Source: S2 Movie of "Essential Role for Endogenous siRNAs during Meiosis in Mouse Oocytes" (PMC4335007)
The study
The authors study endogenous siRNAs in mouse oocytes. AGO2 is the only mammalian ARGONAUTE protein that can cut target mRNAs. They made females whose oocytes carry a catalytically inactive form, Ago2 ADH (Ago2 fl/ADH with oocyte-specific Zp3-Cre), which can still bind small RNAs, and examined the oocytes.

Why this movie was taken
To follow chromosomes and spindle poles live during meiotic maturation in an Ago2 ADH oocyte; S1 Movie is the Ago2 fl/ADH control without Cre. Full-grown oocytes were injected with cRNAs for AURKA-EGFP (green, labels spindle poles) and H2B-mCherry (red, labels chromosomes), held for 5 h in milrinone, which blocks germinal vesicle breakdown, then moved to milrinone-free medium and filmed. One oocyte, single panel with merged colours; time-lapse confocal, maximum projections of z series (stated for the figure frames taken from this movie). One image about every 18 min for about 16 h; the printed clock, apparently h:min, runs from 00:00 to 16:20. No scale bar.

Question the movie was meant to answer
How do the chromosomes and spindle poles behave over time during maturation in an oocyte with catalytically inactive AGO2?

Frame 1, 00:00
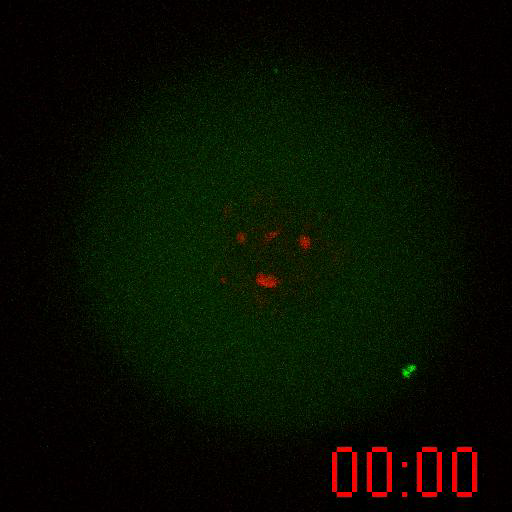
This is a full-grown mouse oocyte, a cell that must build a meiotic spindle without centrioles. Instead, acentriolar microtubule-organizing centres (MTOCs) gather into two poles. Milrinone blocks the phosphodiesterase PDE3A, so cAMP and PKA stay high and CDK1 stays off. Once the drug is removed, a normal oocyte breaks down its nucleus (the germinal vesicle), condenses and aligns its bivalents, separates homologues into a small polar body, and arrests at metaphase II. Here the wild-type Ago2 allele was deleted during oocyte growth, leaving AGO2 that binds small RNAs but cannot cut their targets. The movie therefore asks whether a transcriptome shaped without siRNA-guided slicing still supports spindle assembly and chromosome segregation.

At clock zero the oocyte still appears to be in prophase I. H2B-mCherry marks a few dense clumps, probably heterochromatin, within a faint, roughly round haze near the cell centre, which fits chromatin still spread through an intact germinal vesicle rather than individualized bivalents. AURKA-EGFP is mostly diffuse in the cytoplasm, with no bipolar array around the chromatin. One bright focus sits near the cortex, far from the nucleus. It is probably a cortical MTOC, though a reporter aggregate is possible; recruitment to a spindle pole later would favour the first.

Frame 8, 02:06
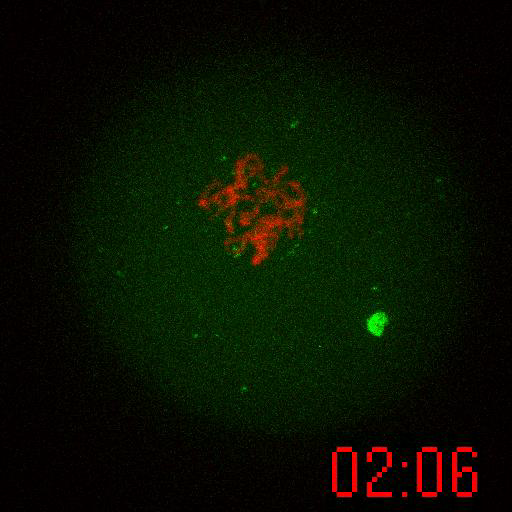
The oocyte has left prophase arrest and entered meiosis I, so loss of AGO2 slicing has not blocked CDK1 activation here. For over an hour the nucleus changes little. Chromatin then condenses across the nuclear area from about 01:30, and by 02:06 the H2B-mCherry haze has become crowded threads and loops, probably condensing bivalents, drawn into a smaller, off-centre mass. No envelope marker is present, but soluble AURKA-EGFP stays 12 to 17% lower over the nucleus until 01:30, nearly evens out at 01:48 and exceeds the surrounding cytoplasm by 02:06. Germinal vesicle breakdown therefore probably began between 01:30 and 01:48 and was complete by 02:06.

The cytoplasm switches too, and earlier. The cortical AURKA focus enlarges almost from the start, more than doubling in area by 01:48, while the diffuse reporter rises far less. This fits kinase recruitment to a maturing MTOC before the chromosomes become distinct. In the last interval the focus moves inward toward the chromosomes by about a seventh of the cell's diameter, probably by microtubule-based transport. This strengthens the MTOC reading, though a carried aggregate remains possible. Smaller AURKA foci appear through the cytoplasm and beside the chromosomes, probably additional MTOCs. The chromosomes have no bipolar spindle poles yet.

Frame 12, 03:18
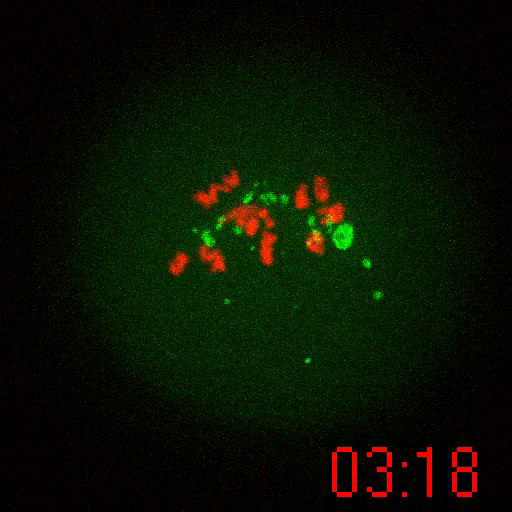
The oocyte is now in prometaphase I, building microtubule-organizing activity among its chromosomes but without two opposed poles. Chromosomes compact first: by 02:42 the H2B-mCherry threads are short, thick bodies, probably bivalents. Between 02:42 and 03:18 they spread apart, lengthening the array by about two-thirds while its width hardly changes, so the spreading is already along one axis. Microtubules newly nucleated near chromatin and motors on the chromosome arms probably drive it.

AURKA-EGFP foci brighten and multiply beside the chromosomes, then form a broken arc through them, as expected for MTOCs being fragmented, gathered and activated. In mouse oocytes with normal siRNAs, MTOCs near the chromosomes also fragment further after nuclear breakdown, driven by the kinesin KIF11 [PMC4501430]. The large focus makes another fast step between 02:42 and 03:00 and now sits against one end of the array, with smaller foci trailing behind. Its arrival strengthens the MTOC reading, but its dim interior leaves an AURKA-coated aggregate possible, and it has not yet become a proven pole.

Scattered chromosomes and unsorted MTOCs also occur in early prometaphase of normal oocytes, so this frame alone does not show a defect. The test is whether poles and a plate follow.

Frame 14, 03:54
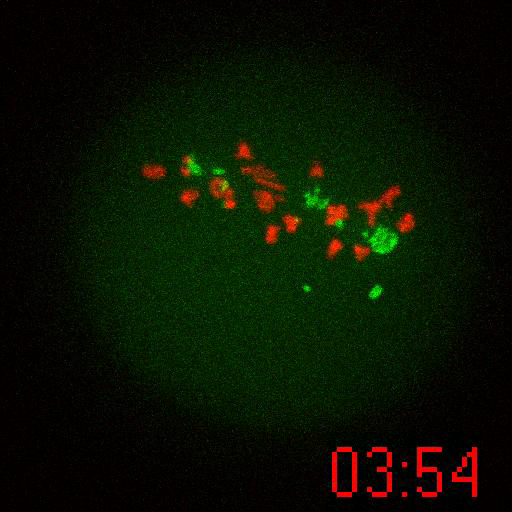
The oocyte is extending its prometaphase array instead of compacting it: the chromosomes now form a long, loose band almost three-quarters as long as the cell is wide, roughly half again as long as at 03:18. Growing microtubules slid apart by kinesin-5 probably drive this, although tubulin is unlabelled. In the control oocyte of S1 Movie, the prometaphase chromosomes stay in a compact ball about a third of the cell's width, so the stretched array is already abnormal in extent and hints at unrestrained outward sliding or poorly focused microtubule forces.

AURKA-marked MTOCs are meanwhile coalescing. The broken arc becomes a few clusters: a small one near one end, one mid-array, and the large body near the other. Two trailing foci meet and become one elongated body, and another lone focus moves inward, as expected for dynein-driven gathering. The large body has grown and become granular, which favours clustered MTOCs over a coated aggregate.

Sorting remains incomplete. The mid-array cluster has not joined either end, and bivalents lie along the whole band, one beyond the large body, with no plate. At about 2 h after probable nuclear breakdown, incomplete sorting is expected even in normal mouse oocytes, which are not yet bipolar at 1.5 h [PMC5797964]; the length of the array is the more telling feature.

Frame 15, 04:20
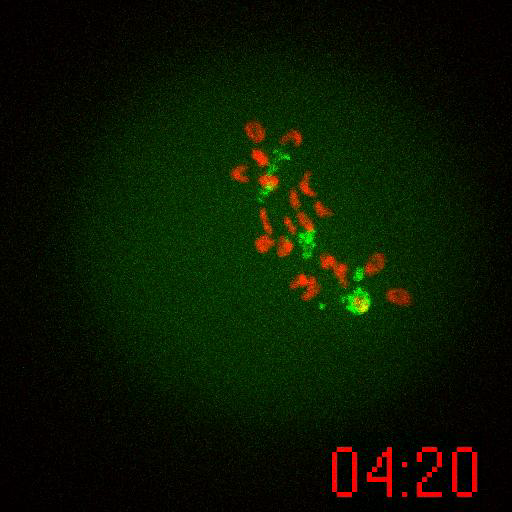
The oocyte keeps its meiosis I chromosomes in an elongated prometaphase array instead of gathering them into a plate, and its poles remain unsorted. The whole array has turned by about 40 degrees over a longer than usual gap of 26 min. Spindle rotation, rolling of the round oocyte or its being moved during the pause could cause this, so the slightly shorter projected length is not firm evidence of compaction.

H2B-mCherry now resolves individual bivalents as rings, crescents and rods, shapes expected of homologues held by chiasmata. Several between the two AURKA clusters farther from the large body lie lengthwise along the array, suggesting that microtubules are pulling on them, although kinetochores and tubulin are unlabelled.

AURKA-marked MTOCs still form three groups: a stretched string at one end, a stronger mid-array cluster and the large body at the other. The two outlying foci have probably been drawn closer, one now perhaps beside the large body. Chromatin overlaps that body, either through projection or direct contact. The middle cluster could still become a third pole, but at about 2.5 h after probable nuclear breakdown it also fits sorting at a normal pace: control mouse oocytes elsewhere were bipolar by 4.5 h, with MTOCs still scattered along the spindle [PMC5797964].

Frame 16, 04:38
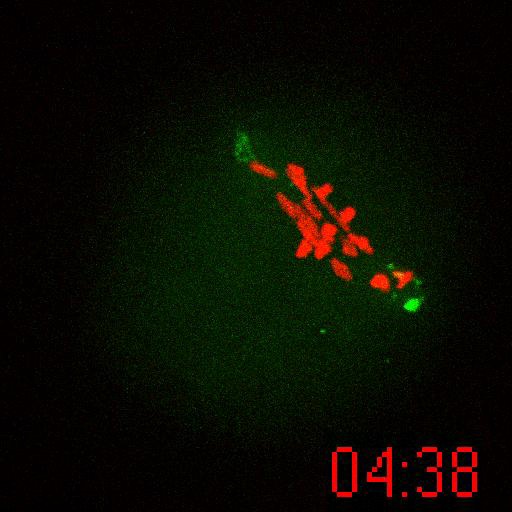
The oocyte has sorted its scattered MTOCs into a bipolar arrangement, and most bivalents have moved to the region between the poles. The AURKA-marked middle cluster is gone. A dim, hollow group now lies beyond one end of the chromosomes, and a compact bright focus with smaller satellites beyond the other. This weakens my earlier multipolar reading and, about 2.6 h after probable nuclear breakdown, fits sorting at a normal or even early pace. MTOCs were probably pushed outward by kinesin-5, though the middle cluster's destination is unseen. Diffuse cytoplasmic AURKA-EGFP also falls by about 40% and the visible cell outline shrinks in this one step, so the imaging changed; lost foci and dimmer poles are partly unreliable.

The AURKA groups at the two ends are about 40% farther apart than at 04:20, over half the cell's diameter, and many bivalents are drawn into rods or thin-necked shapes along the axis. The spindle is roughly twice as long as the metaphase spindle of the control oocyte in S1 Movie. This suggests strong outward sliding, with homologues pulled toward opposite poles while chiasmata still hold them, although kinetochores are unlabelled.

Alignment remains poor: one bivalent lies against the dim pole and two sit near the bright one, with no plate. The poles look unequal, but that comparison carries the same caution. One small focus remains in the cytoplasm, outside the spindle.

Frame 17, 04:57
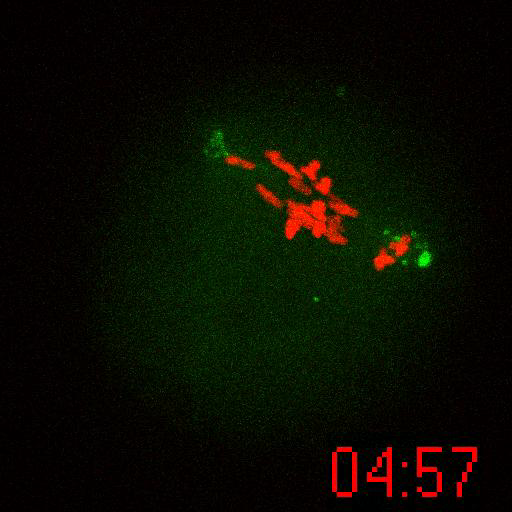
The oocyte is holding a bipolar meiosis I spindle and has begun to gather its central bivalents, but congression is incomplete. The bivalent that lay just outside the main group toward the bright pole appears to have rejoined it, so the group is slightly shorter and its gap to the polar pair is wider. Chromokinesins or kinetochore motors such as CENP-E could drive this, although neither is labelled. There is still no plate.

Three bivalents remain at the poles: one beside the dim AURKA group and two among the bright pole's satellites. Their distances to the poles hardly change, so they are probably held there by pole-directed attachments or a local balance of forces.

Pole separation is nearly constant after the earlier jump, suggesting that spindle elongation has paused. The bright pole is still a compact focus with loose satellites, so its MTOCs remain incompletely clustered. The axis has turned about 15 degrees; rolling of the oocyte could explain this as well as spindle rotation. Slow congression and a lasting alignment defect both remain possible.

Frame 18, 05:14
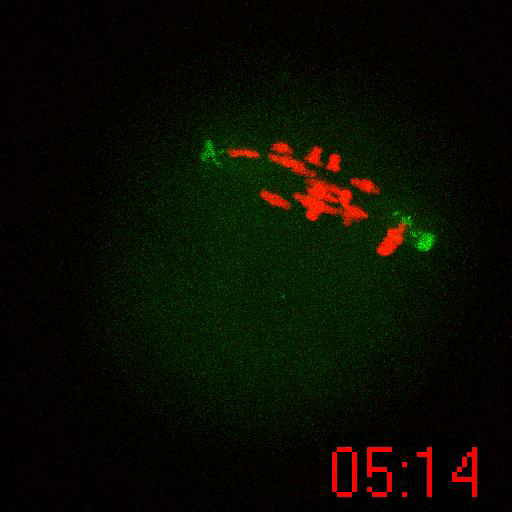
The oocyte is consolidating its spindle poles while its chromosomes fail to gain alignment. At the bright pole, AURKA-marked satellites that surrounded the polar bivalents have drawn into a short string beside a larger, granular main body; the dim group has also become tighter and more distinct. This fits continued MTOC clustering, probably by dynein and NuMA or the minus-end motor HSET, none of them labelled. The lone cytoplasmic focus has faded and remains outside the spindle.

Pole separation is essentially unchanged, supporting a pause in elongation. The central bivalents are no more compact along the axis, and some near its edges now stand apart, so the congression I inferred at 04:57 has not continued. One bivalent remains near the dim pole. The pair near the bright pole now overlaps, through contact or projection, but stays just as far from the pole. Pole focusing is thus advancing without a plate, probably because attachments or chromosome-arm forces remain unbalanced; a delay is still possible.

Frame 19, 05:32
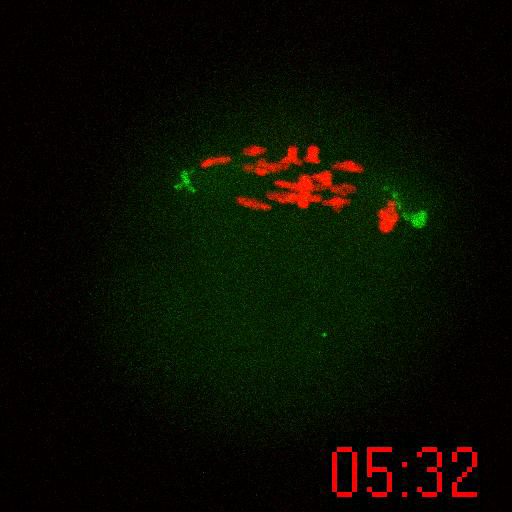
The oocyte is holding a bipolar spindle under tension but still not forming a plate. AURKA-marked pole separation is essentially unchanged, so the elongation pause persists. Within the central group, most bivalents now lie as slender, nearly parallel rods along the pole-to-pole axis, and the former clump has resolved into separate ones. This suggests that more homologue pairs are being pulled toward opposite poles, though kinetochores are unlabelled. Two stubby bivalents still lie crosswise, and the group is no shorter along the axis: bivalents are orienting without congressing.

The polar bivalents keep their distances, one near the dim pole and an overlapping pair near the bright one. At the bright pole, satellites now form a nearly continuous string into the main body, while the dim group stays branched, so focusing is unequal. The axis turned another 15 degrees or so.

The cytoplasmic focus, if the same one, is brighter and farther from the spindle, so its earlier fading was probably a depth effect, and it is not being recruited. At roughly 3.5 h after probable nuclear breakdown, slow congression remains possible.

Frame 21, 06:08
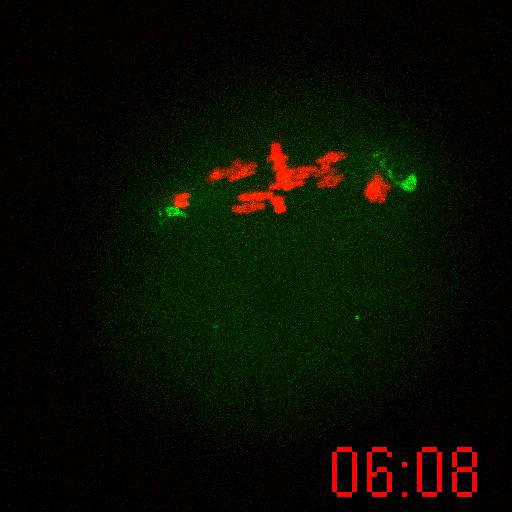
The oocyte is losing alignment: a bivalent that was stretched near the dim pole has been drawn in until it touches or overlaps the AURKA-marked group. By 05:50 it had shortened from a rod to a stubby body with little net movement. Most of its approach followed, ending at less than half its starting distance from the pole. This order suggests that it lost tension and was then pulled in by microtubules from one pole, although tilting could also shorten it in projection.

A second bivalent has shifted toward the same pole, opening a gap in the central group, which is no more compact along the axis. Some bivalents remain drawn along the axis while others lie crosswise, so the ordering seen at 05:32 was only partial. The bright-pole pair keeps its distance.

The dim pole's MTOCs have condensed from a branched group, while the bright pole retains its string; pole separation is unchanged. Roughly 4 h after probable nuclear breakdown, the missing plate alone is not abnormal: the control oocyte in S1 Movie shows no clear plate at a similar stage either, though its chromosomes stay in a ball about half as long. Movement into a pole suggests unstable attachments. There is no sign of anaphase.

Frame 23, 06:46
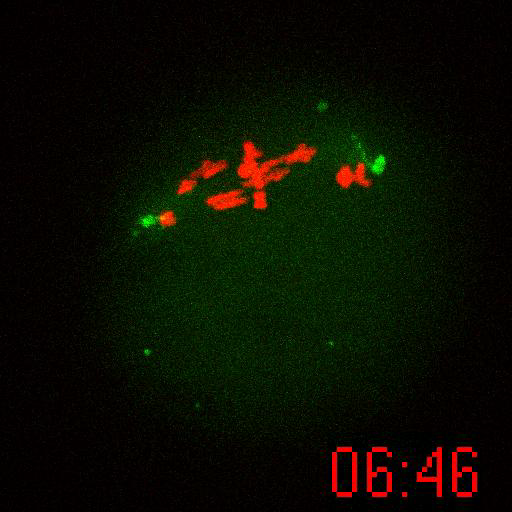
The oocyte remains in meiosis I with a stable bipolar spindle that still cannot align its chromosomes. The AURKA-marked poles are as far apart as at 06:08, and the central bivalents are no more compact along the axis, so balanced outward forces probably maintain spindle length while individual attachments fail to centre chromosomes.

The bivalent drawn toward the dim pole stays touching or overlapping its MTOCs, now on the spindle side; the approach has not reversed, consistent with one-sided attachment. At the bright pole the overlapping pair has resolved into two, the outer one nearer the AURKA body. One may have been pulled poleward, but rotation in depth could also separate them. Several central bivalents still look stretched along the axis while a stubby one stays apart, so tension remains uneven.

More AURKA foci are visible in the cytoplasm, away from the spindle. They are probably unrecruited MTOCs, although some may simply have entered the imaged volume. About 4.7 h after probable nuclear breakdown there is no plate or anaphase.

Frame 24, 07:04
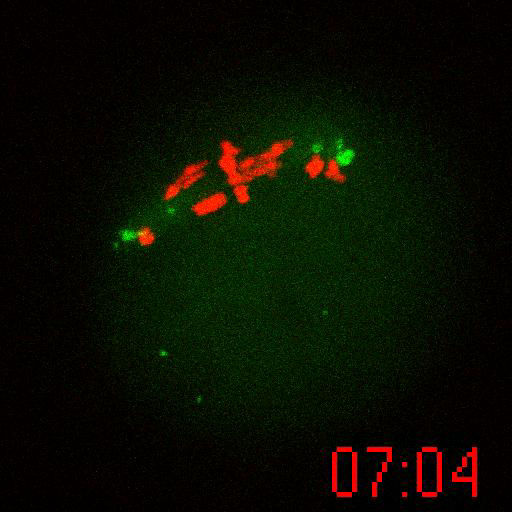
The oocyte still holds its meiosis I spindle in an unresolved tug-of-war. AURKA-marked pole separation is unchanged within a few percent, and so is the axial spread of the central bivalents. The dim-pole bivalent still touches its MTOCs and the bright-pole pair has not escaped, which strengthens persistent one-sided attachment over a brief delay. A short column of chromatin lies across the axis near the midzone, little changed from 06:46, so some bivalents may be near balance while others remain stretched lengthwise beside it. This is at most a partial plate.

MTOC organization is still changing. At the bright pole, the string has become a rounder, larger main body with two separate foci. The one beside the inner bivalent may be the outlying focus seen nearby at 06:46, now absent from its old place and probably drawn in by dynein; a detached piece of the string is also possible. Another focus now lies within the spindle near the dim pole, recruited, shed from that pole, or newly in view. Anaphase has not begun.

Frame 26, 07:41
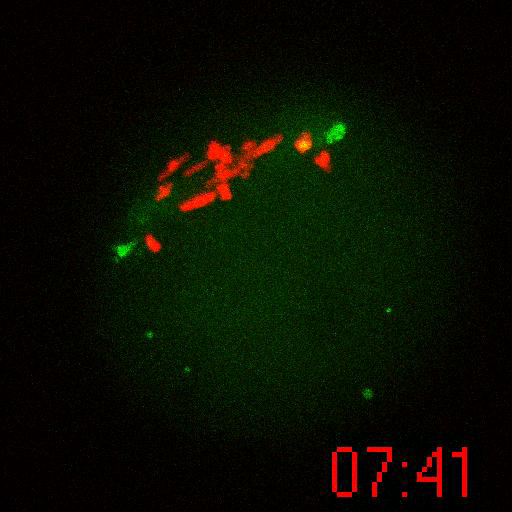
The oocyte is loosening the grip of its poles on misaligned bivalents without centring them. The dim-pole bivalent still overlaps AURKA-marked MTOCs at 07:23, but by 07:41 it is about twice as far from the pole, with a clear gap, and lies crosswise. At the bright pole, the outer bivalent backs off in two steps, by roughly a third at 07:23 and by more than half in all at 07:41, while the inner one barely changes. These retreats weaken my reading of fixed one-sided attachment. In vertebrate cells, AURKA contributes to phosphorylating kinetochores so that faulty attachments are released [PMC8003821]; that, or polar ejection forces, could act here, though rotation in depth may contribute.

Pole focusing continues. The bright pole has become one compact body, while its separate focus now overlaps the inner bivalent, by contact or projection. The focus inside the spindle near the dim pole fades to a haze. Pole separation grows only slightly, and the central bivalents keep their axial spread, with mixed orientations around the midzone column. At about 5.7 h after probable nuclear breakdown, there is no full plate or anaphase.

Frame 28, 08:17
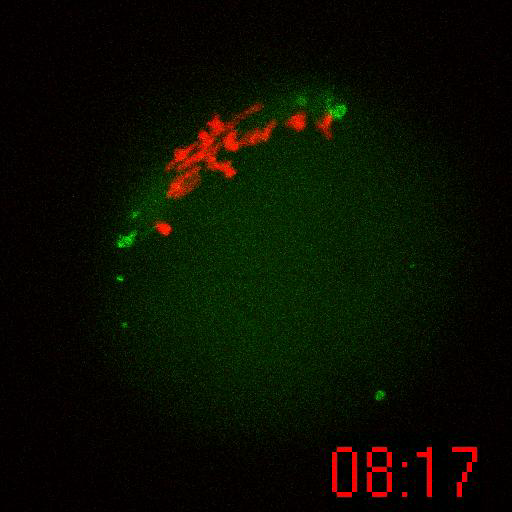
The oocyte is still exchanging bivalents between pole attachment and release without forming a plate. The dim-pole bivalent backs off a little farther by 07:59, then stalls outside the central group. The two near the bright pole diverge: the outer one returns until it touches AURKA-marked material, while the inner one moves away. So the outer bivalent's earlier release was not lasting, which favours repeated loss and regain of unbalanced attachments, although depth changes contribute uncertainty. Central bivalents overlap more and the midzone column is less distinct, but their axial spread and the pole separation barely change.

Pole focusing has partly reversed. The bright body becomes hollow with fainter neighbours, and a focus beside the inner bivalent no longer overlaps it. Two cytoplasmic foci now line up nearer the dim pole, perhaps drawn in by dynein.

The spindle lies closer to the cortex and more bowed along it; actin-driven migration or rolling could explain this. About 6.3 h after probable nuclear breakdown, anaphase has not begun.

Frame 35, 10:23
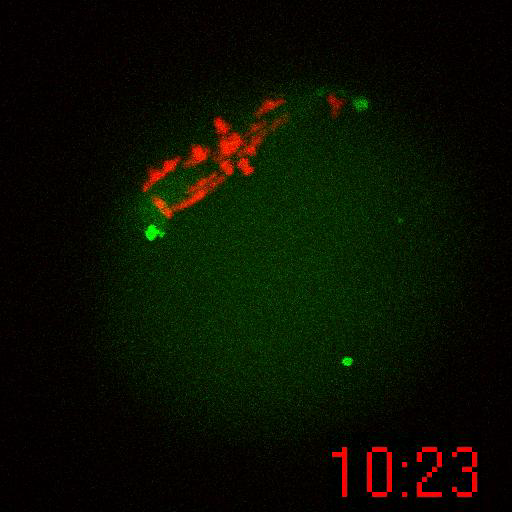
The oocyte has recovered two bivalents from near its poles but still cannot form a plate. The inner bivalent at the formerly bright pole moved steadily back, reaching the edge of the central group at about 09:11 and merging by 09:29. The one near the opposite pole stayed apart until 09:47, then seems to have met the group's edge, where a crosswise bivalent now sits, although chromosome identity is uncertain there. The outer bivalent remains near its pole.

Congression is not compaction: AURKA-marked pole separation is unchanged, yet the central chromosomes occupy roughly a quarter more of the axis. Long, stretched bivalents now flank a chromosome-poor zone filled with AURKA haze, so opposed pulling persists with poor centring.

The formerly dim pole has become compact and the brighter one. Of the two nearby cytoplasmic foci, the nearer drew up to this pole and was gone by 08:53. The other was missing at 09:11, but a faint focus just outside the pole at 09:29, gone by 09:47, was probably the same one arriving. Capture is therefore likely, though depth loss is possible. Two far foci remain unrecruited.

About 8.4 h after probable nuclear breakdown there is no anaphase, so the spindle checkpoint, probably sensing faulty attachments, may be delaying it.

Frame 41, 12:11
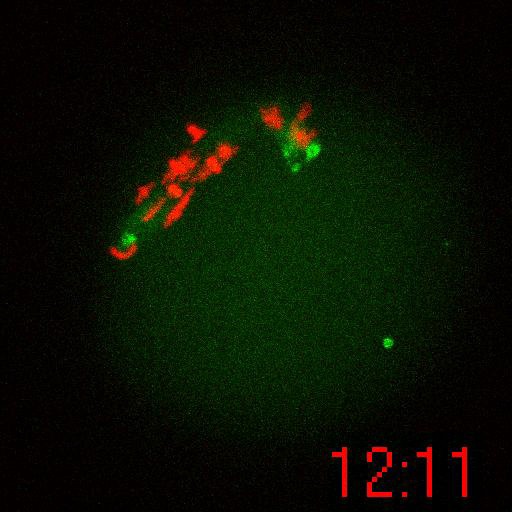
The oocyte is losing chromosomes to both spindle poles instead of centring them, so the recovery I described at 10:23 did not last. The crosswise bivalent nearest the compact AURKA-marked pole bends into a crescent by 10:41, closes on the pole, appears beside it at 11:35, and by 11:53 caps its outer side, beyond the spindle. Loss of balanced attachment, followed by poleward pulling along microtubules, probably brought it to the pole. The last step past the pole is less certain, because the spindle tilts strongly in depth at that time.

At the opposite end, slender chromatin links the central group to outlying chromosomes until about 10:59, then a gap opens. By 12:11 two or three bodies cluster at that pole; they could be whole bivalents or homologues separated early. Most chromosomes remain between the poles, so this is not orderly anaphase.

That pole leaves view around 11:17 to 11:35, together with nearly a third of the visible chromatin, so this end tilted out of the imaged depth. It returns as several AURKA foci, through MTOC fragmentation or because rolling exposed separate foci. The poles are about a fifth closer in projection and the axis is bent, from spindle buckling or tilt. About 10 h after probable nuclear breakdown, no polar body is visible.

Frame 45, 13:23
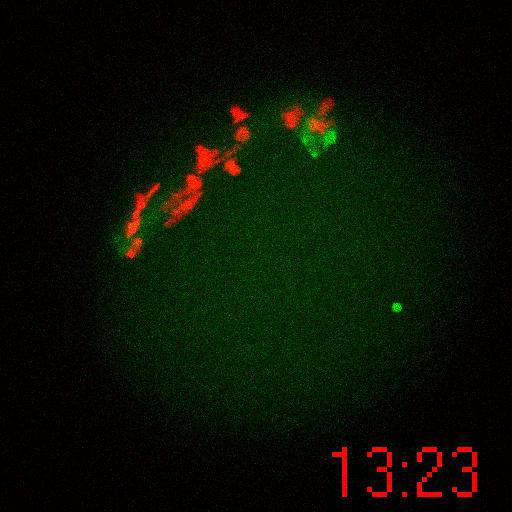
The oocyte is scattering its chromosomes along almost the whole spindle, drawing more of them to the compact pole without any orderly anaphase. By 12:29 a slender rod facing that pole has disappeared and a rounded body sits beside the crescent-shaped bivalent. It is probably the same bivalent, which lost its opposing attachment and recoiled poleward within one 18-min interval. The two then overlap, and by 13:23 only one short body is distinct there, through merging in projection or loss in depth. A bivalent on the cortical flank approaches more gradually, at the end of a thin chromatin chain.

Stretched rods still lie parallel along the axis, so many homologues probably remain linked under tension. At the fragmented pole, the outlying chromosomes stay among several AURKA foci.

The compact pole fades to a diffuse haze, suggesting MTOC dispersal, though depth loss is possible. The poles are slightly farther apart again, so the earlier shortening was probably at least partly tilt. Roughly 11 h after probable nuclear breakdown, no polar body is visible.

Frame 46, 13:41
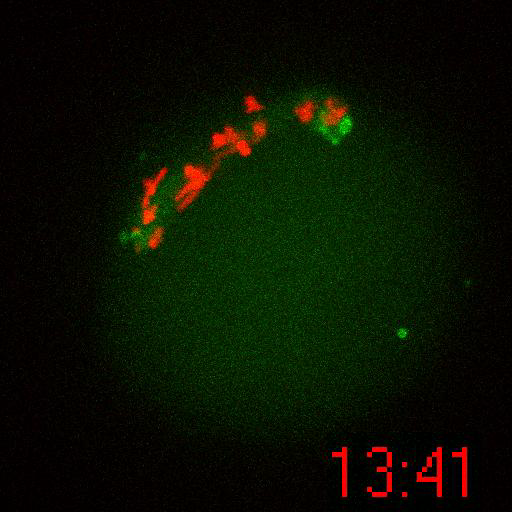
The oocyte stays in its scattered meiosis I arrangement, with chromosomes pulling further apart near the middle of the spindle but no orderly anaphase. Two central chromatin groups that touched at 13:23 now have a gap, bridged by a thin, faint H2B-mCherry strand. This is probably a strongly stretched bivalent whose homologues remain linked, although a separate chromosome crossing the gap would look similar. Parallel rods still point along the axis, and AURKA-marked pole separation is almost unchanged, so local forces rather than spindle elongation probably opened it.

At the formerly compact pole, AURKA haze resolves into small foci with faint chromatin among them. The bivalent that seemed to disappear there was therefore probably deeper, and the pole is better described as fragmented than fully dispersed. At the other pole, two chromosome bodies now overlap.

The spindle and the distant cytoplasmic focus turn in the same direction, favouring whole-oocyte rolling over independent spindle rotation; changing depth may thus exaggerate the gap. No polar body is visible.

